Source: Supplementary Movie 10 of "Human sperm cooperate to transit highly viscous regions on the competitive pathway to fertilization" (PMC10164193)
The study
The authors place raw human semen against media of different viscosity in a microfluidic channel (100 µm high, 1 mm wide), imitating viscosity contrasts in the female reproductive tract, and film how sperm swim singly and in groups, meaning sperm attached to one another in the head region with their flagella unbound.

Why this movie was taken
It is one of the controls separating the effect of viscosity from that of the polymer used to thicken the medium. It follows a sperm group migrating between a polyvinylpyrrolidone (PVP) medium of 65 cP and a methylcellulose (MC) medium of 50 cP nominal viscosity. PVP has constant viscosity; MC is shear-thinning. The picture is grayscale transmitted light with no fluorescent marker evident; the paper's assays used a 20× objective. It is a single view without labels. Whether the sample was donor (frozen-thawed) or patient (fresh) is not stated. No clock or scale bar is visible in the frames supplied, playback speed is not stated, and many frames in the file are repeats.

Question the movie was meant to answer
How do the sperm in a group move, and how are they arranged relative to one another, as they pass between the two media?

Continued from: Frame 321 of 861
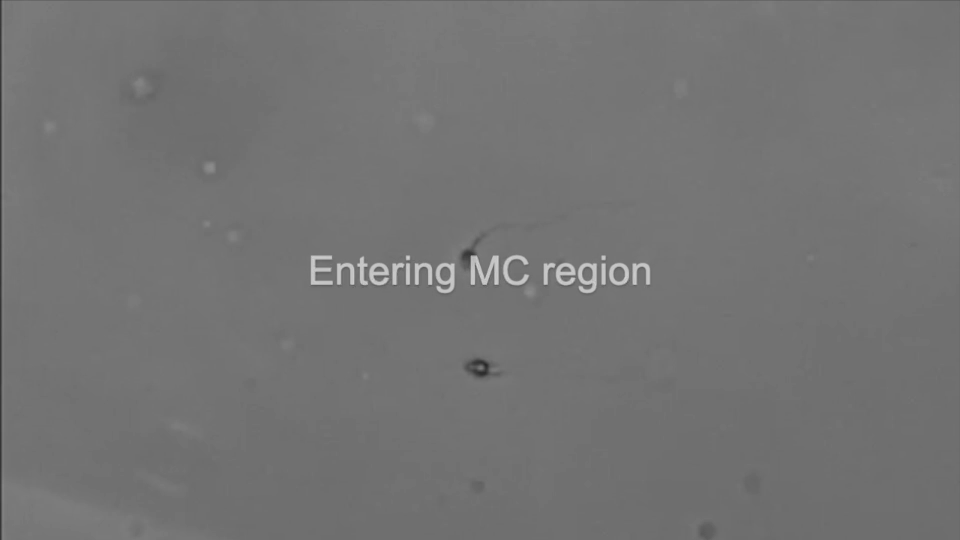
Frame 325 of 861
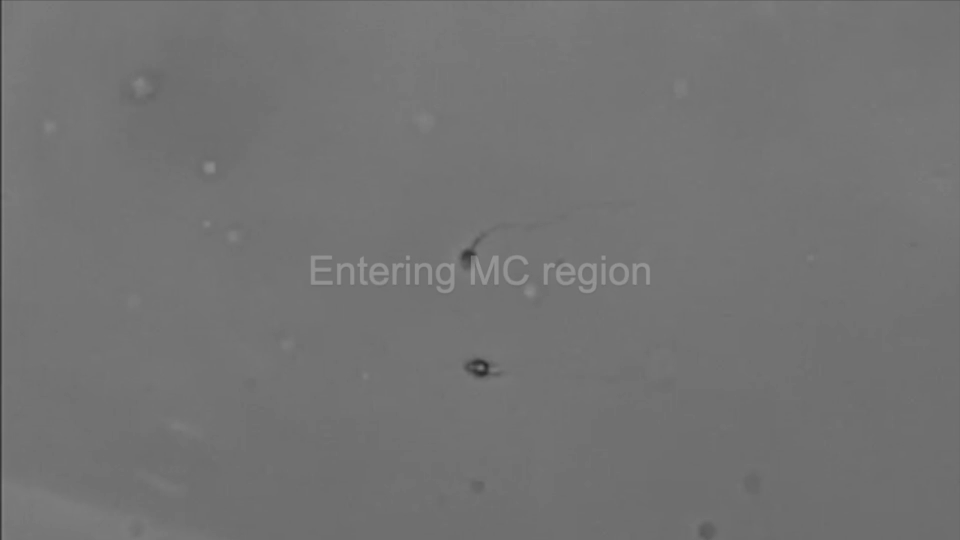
Neither the pair nor the lone sperm has resumed swimming: the lone flagellum keeps the same arch behind its neck, the pair keeps its closed heads and two short trailing strands, and only the caption fades. This is still the paused moment, so it adds nothing about thrust, beat shape or head attachment in MC.

With the caption dimmer, the lone cell's head is easier to read: it is dark next to the neck and paler toward its front, and the flagellum leaves it at a steep angle to its overall line. That posture fits the sideways-swing phase of its beat, in which it earlier made little net progress. The front was also paler than the neck end in PVP, in several phases of the beat, so this is probably the structure of the head, with the acrosome-covered half looking lighter, rather than a tilt; lettering still covers one side of it.

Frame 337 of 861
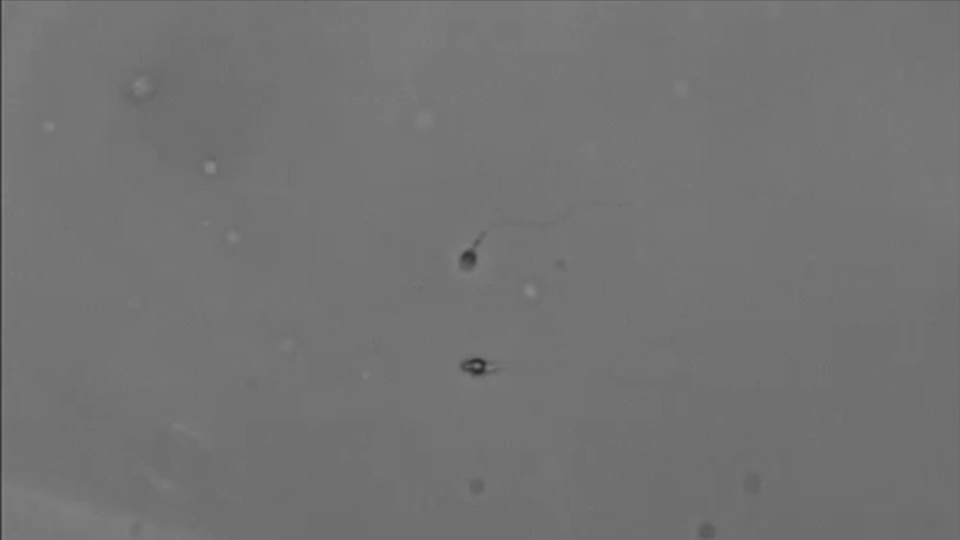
The pair and the lone sperm are beating again, and because both restart together from the posture they held, the stop was a playback pause rather than an effect of MC. The pair gains about a fifth of a head length while suspended particles stay put, so its flagella are producing thrust in the labelled MC region. Its heads remain closed in one compact profile, and the two short strands, probably midpieces, still trail side by side, now more evenly matched. That suggests a slight rock or roll of the joined heads, though much less than a full beat has passed.

The lone head barely advances, but its flagellum flattens beyond the neck arch and a reverse bend becomes clearer further toward the tip, as expected for a wave travelling along the axoneme. With the caption gone, its head is still darker near the neck and paler in front, as it was in PVP, which fits a lasting head structure rather than a tilt. The interval is too short to judge speed in MC.

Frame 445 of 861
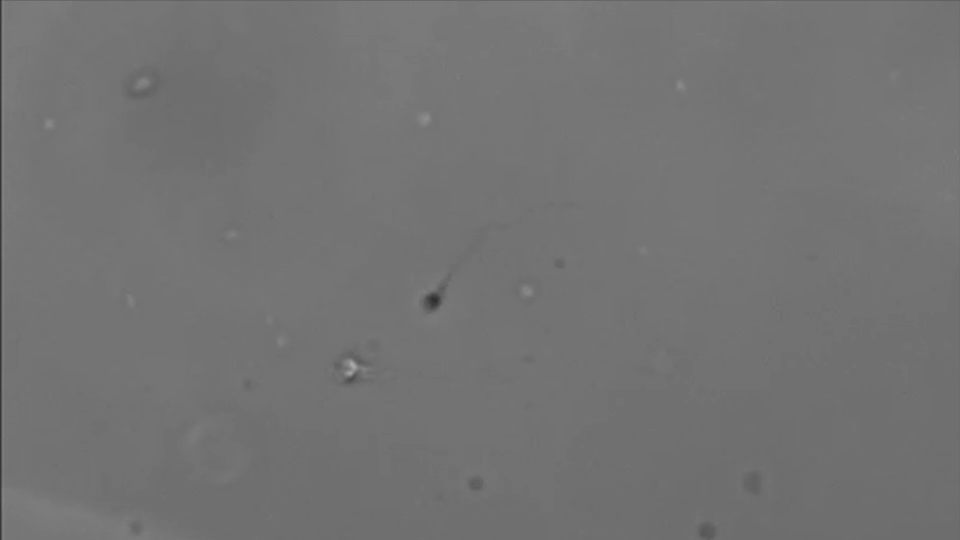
The pair keeps swimming in the labelled MC region, but its closed heads do not stay closed: they broaden into two side-by-side profiles, briefly splay, and then close again into one bright, rounded profile. By the test I set earlier, the compact shape was probably a passing roll or hinge, not a lasting alignment. Two strands now leave the heads and converge into a narrow shared trail, so both flagella run close together, though I cannot tell whether they beat in step.

The pair gains about six head lengths against suspended particles, at first at roughly four-fifths of its last PVP pace, then at about half of it. The drop comes as the heads splay and turn bright while the lone sperm and the particles stay sharp, so the pair itself is tilting or leaving the focal plane; travel in depth would hide part of its motion, so weaker thrust need not be the cause. Only at the very end does the focus itself begin to shift.

The lone sperm gains about two and a half head lengths, no slower than before. Its flagellum still arches mainly to the same side, and its course now points about 50° from the level line it nearly followed at first, against 20–30° in PVP, turning toward the side to which its head is bent. That is what a one-sided beat should do; in human sperm, asymmetric waveforms give curved paths (PMC5680276).

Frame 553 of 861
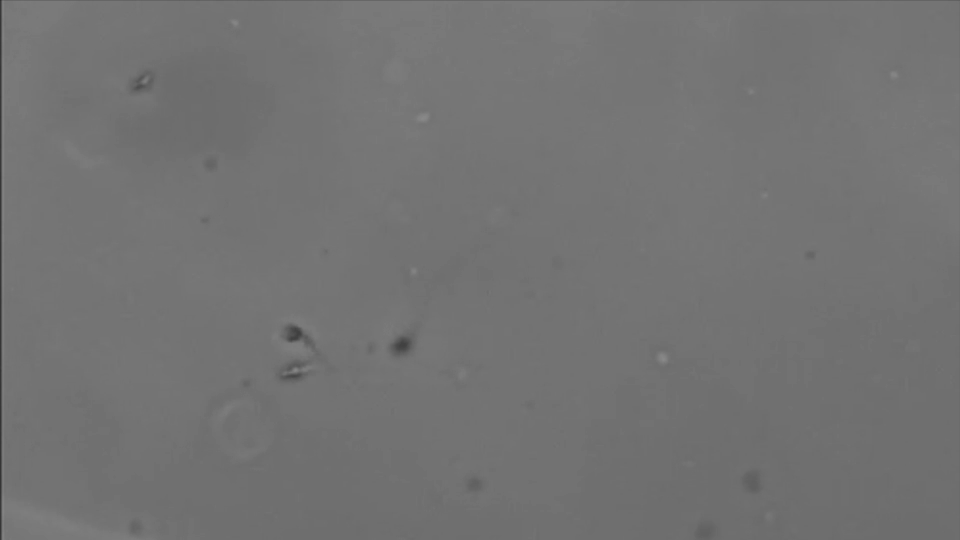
The pair is coming apart at its heads in MC. The joined heads first form one rounded profile, then turn across their course and open progressively into two side-by-side heads, until a gap wider than a head's width separates them. One looks dark and rounded and the other bright and then narrow, as expected if two flattened heads have rolled independently and lie at different depths. Their proximal flagella converge behind them in a V, so the cells may still touch or be entangled there, but head-to-head attachment is probably lost. Unequal thrust or torque could peel them apart; the contact may also have weakened with time, so MC need not be the cause.

The view is refocused early in this stretch: the pair sharpens while the lone sperm blurs, so the two now swim at different depths. Two flagella can at last be told apart, because the shared trail forks into two strands toward the tips. These distal parts diverge before the heads open, so the cells may already be pulling in slightly different directions.

The pair advances only about three head lengths, close to the lone cell's two and a half, so its speed advantage has largely gone. It is slowest while rounded and still joined, even though it is back in focus with long flagella in view; this weakens my earlier suggestion that tilting alone hid its progress. The lone sperm still advances, though its blurred flagellum hides its beat.

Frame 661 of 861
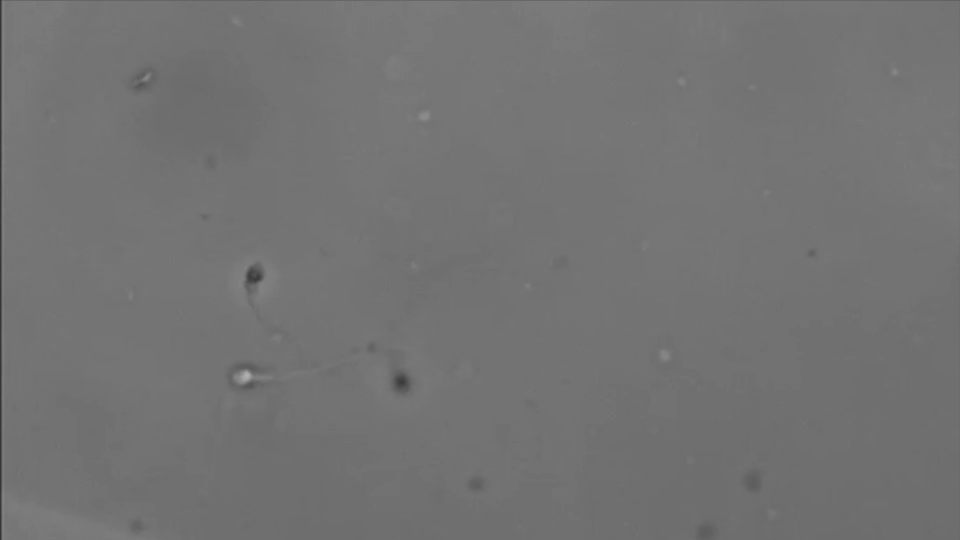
The former pair has now split into two independent swimmers in the labelled MC region, which confirms that head-to-head attachment is lost. The heads move steadily apart, from a gap of just over one head width to about five head lengths, and their courses diverge widely. Each cell clearly trails its own flagellum. Their tails still cross behind them and may touch distally, but no longer hold the heads together.

One cell's head swings from side to side as its proximal flagellum re-bends, showing its own active beat. The other keeps a long, nearly straight flagellum while its narrow head becomes bright and rounded, probably by rolling or changing depth.

They advance about three and a half and just over two head lengths, against nearly two for the lone sperm. Both are slower than the joined pair was in PVP, as lost cooperation would predict, but the pair had already slowed before its heads opened, so separation cannot be the whole cause; MC or out-of-plane swimming could also contribute. The lone sperm's course keeps curving to the same side and is now nearly at right angles to the line it first followed.

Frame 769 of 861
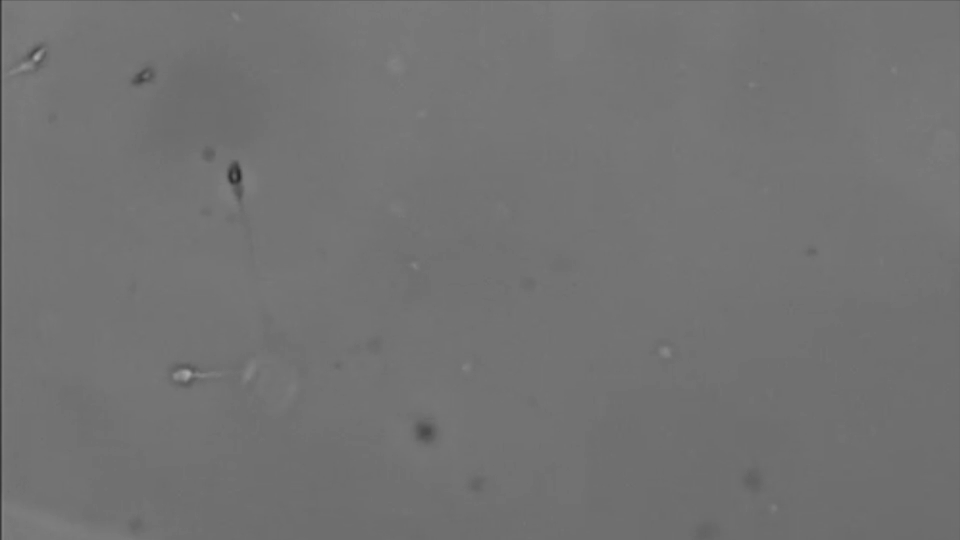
The separated sperm now behave as independent swimmers in the labelled MC region, and neither rejoins the other. Their heads hold widely different courses and end about twice as far apart.

One cell speeds up, covering more than four and a half head lengths against three and a half before. At first its tail still lies across its partner's; it surges once the tails have largely drawn apart, with a narrow head and a straighter flagellum, and gains least shortly afterward when its head looks round. Release from crossed tails, or a flattened head rolling or tilting with the beat, could explain this. It falls short of the joined pair's six in its first stretch of MC, but it is faster than the pair was just before its heads opened. Joining therefore did not guarantee speed here.

Its former partner advances straight and evenly by just under three. Its distal flagellum fades, probably leaving focus, so distal contact cannot be fully excluded. The blurred lone sperm gains about two and a half as its course curves further, so free cells clearly differ in speed in the same medium. A new single sperm also swims in from the edge, trailing its own flagellum.

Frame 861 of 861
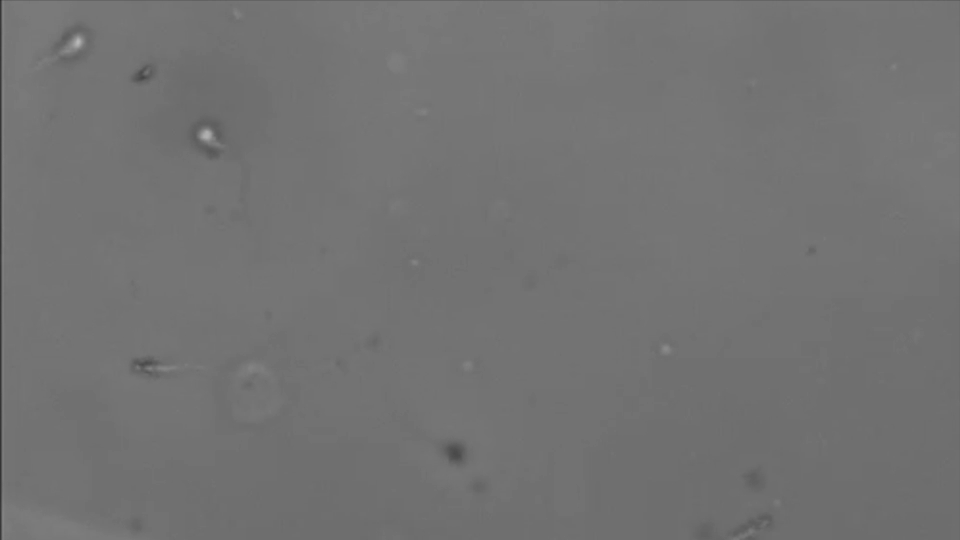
The former partners remain independent, and their heads separate further, to roughly eleven head lengths. The visible flagellum of the faster one draws away from its partner's track, making lingering tail contact less likely.

That faster cell now slows, gaining only a little over two head lengths, even allowing for the slightly shorter interval. It nearly stalls as a sharp bend forms behind its neck, then advances again while its head becomes round and bright, probably by rolling or tilting. Its earlier surge did not last, so release from crossed tails is at most part of the explanation. Its partner gains about two, steadily, as its head turns from bright and rounded to dark and narrow.

The lone sperm gains just under two, and its course now points some 130° away from its first heading. This slow, steady turn toward one side fits its persistently one-sided beat better than a sudden response to MC. Two other single sperm swim near the field's edges, one just arrived, and none joins another. In this movie the pair rearranged before the MC label and its heads opened about seven head lengths beyond it, so timing alone cannot assign the split to polymer or viscosity.

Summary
Each human sperm swims by sending dynein-driven bends down its flagellum; sperm joined at the heads can combine their thrust. No clock is visible, so times are frame numbers. In the labelled PVP region (frames 1–257), a joined pair swam steadily, one head slightly behind the other. Over frames 11–63 it covered about six head lengths to a lone sperm's one, as the lone head swung widely. By frame 205 the stagger had become nearly side by side, and at the MC caption the heads formed a compact profile with two short parallel strands behind, probably midpieces. Playback was paused from about 257 to 335. In the labelled MC region the pair covered about six head lengths by frame 445, against about nine in an equal PVP interval (97–205); most of the drop came after frame 391, as the heads splayed and left focus. It slowed further while still joined (445–481), with its two flagella forking toward their tips. Its heads then opened, were more than a head's width apart by frame 553, and swam independently by frame 661, about eleven head lengths apart at the end.

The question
The movie answers this partly. The pair moved as one unit across the labelled transition, first staggered (frames 1–97), then nearly side by side (205), compact (257, 337), side by side and splayed (about 381–425) and compact again (445). It did not stop on entering MC: the stillness was a playback pause. It separated about seven head lengths beyond the labelled entry. The realignment preceded the caption, and no boundary is visible, so neither change can be assigned to the medium. Rolling and focus changes also blur alignment; in a companion movie (Supplementary Movie 9, PVP to MC at matched 65 cP) a pair alternates between abreast and compact as it rolls and stays joined to the end. That contrast is compatible with the viscosity step mattering more than the polymer, but the paper also lists a pair crossing from 65 to 15 cP without disbanding, and here there is one pair and one direction of travel.

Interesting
1. Being joined did not guarantee speed. The pair outswam both its members' later free swimming at first (about six head lengths over frames 337–445, against more than four and a half and just under three over 661–769), but over 391–497, still joined, it was slower than the faster of them later became. Alignment of thrust may matter more than attachment itself. In Peromyscus mice, sperm groups travel straighter without swimming faster (PMC4123693). Confidence is moderate, because depth changes hide some motion. Tracking many pairs in three dimensions in uniform medium would test it.

2. The two distal flagella forked before the heads opened (461–497, then from about 501). Diverging thrust could peel a compliant adhesion apart. The order is clear in this pair; the cause is a guess. High-speed imaging of both flagella, with micropipette measurements of adhesion strength, could test this.

3. The lone sperm's flagellum arched to one side throughout the frames in which it was sharp, and its course turned about 130° to one side by the end, with no jump at the label. An asymmetric human sperm beat is known to give curved paths and is modulated by calcium (PMC5680276). A surface effect or a gradual response to MC is also possible, since later blur hides its beat. Calcium imaging with CatSper inhibition, at controlled distances from the wall, could separate these.

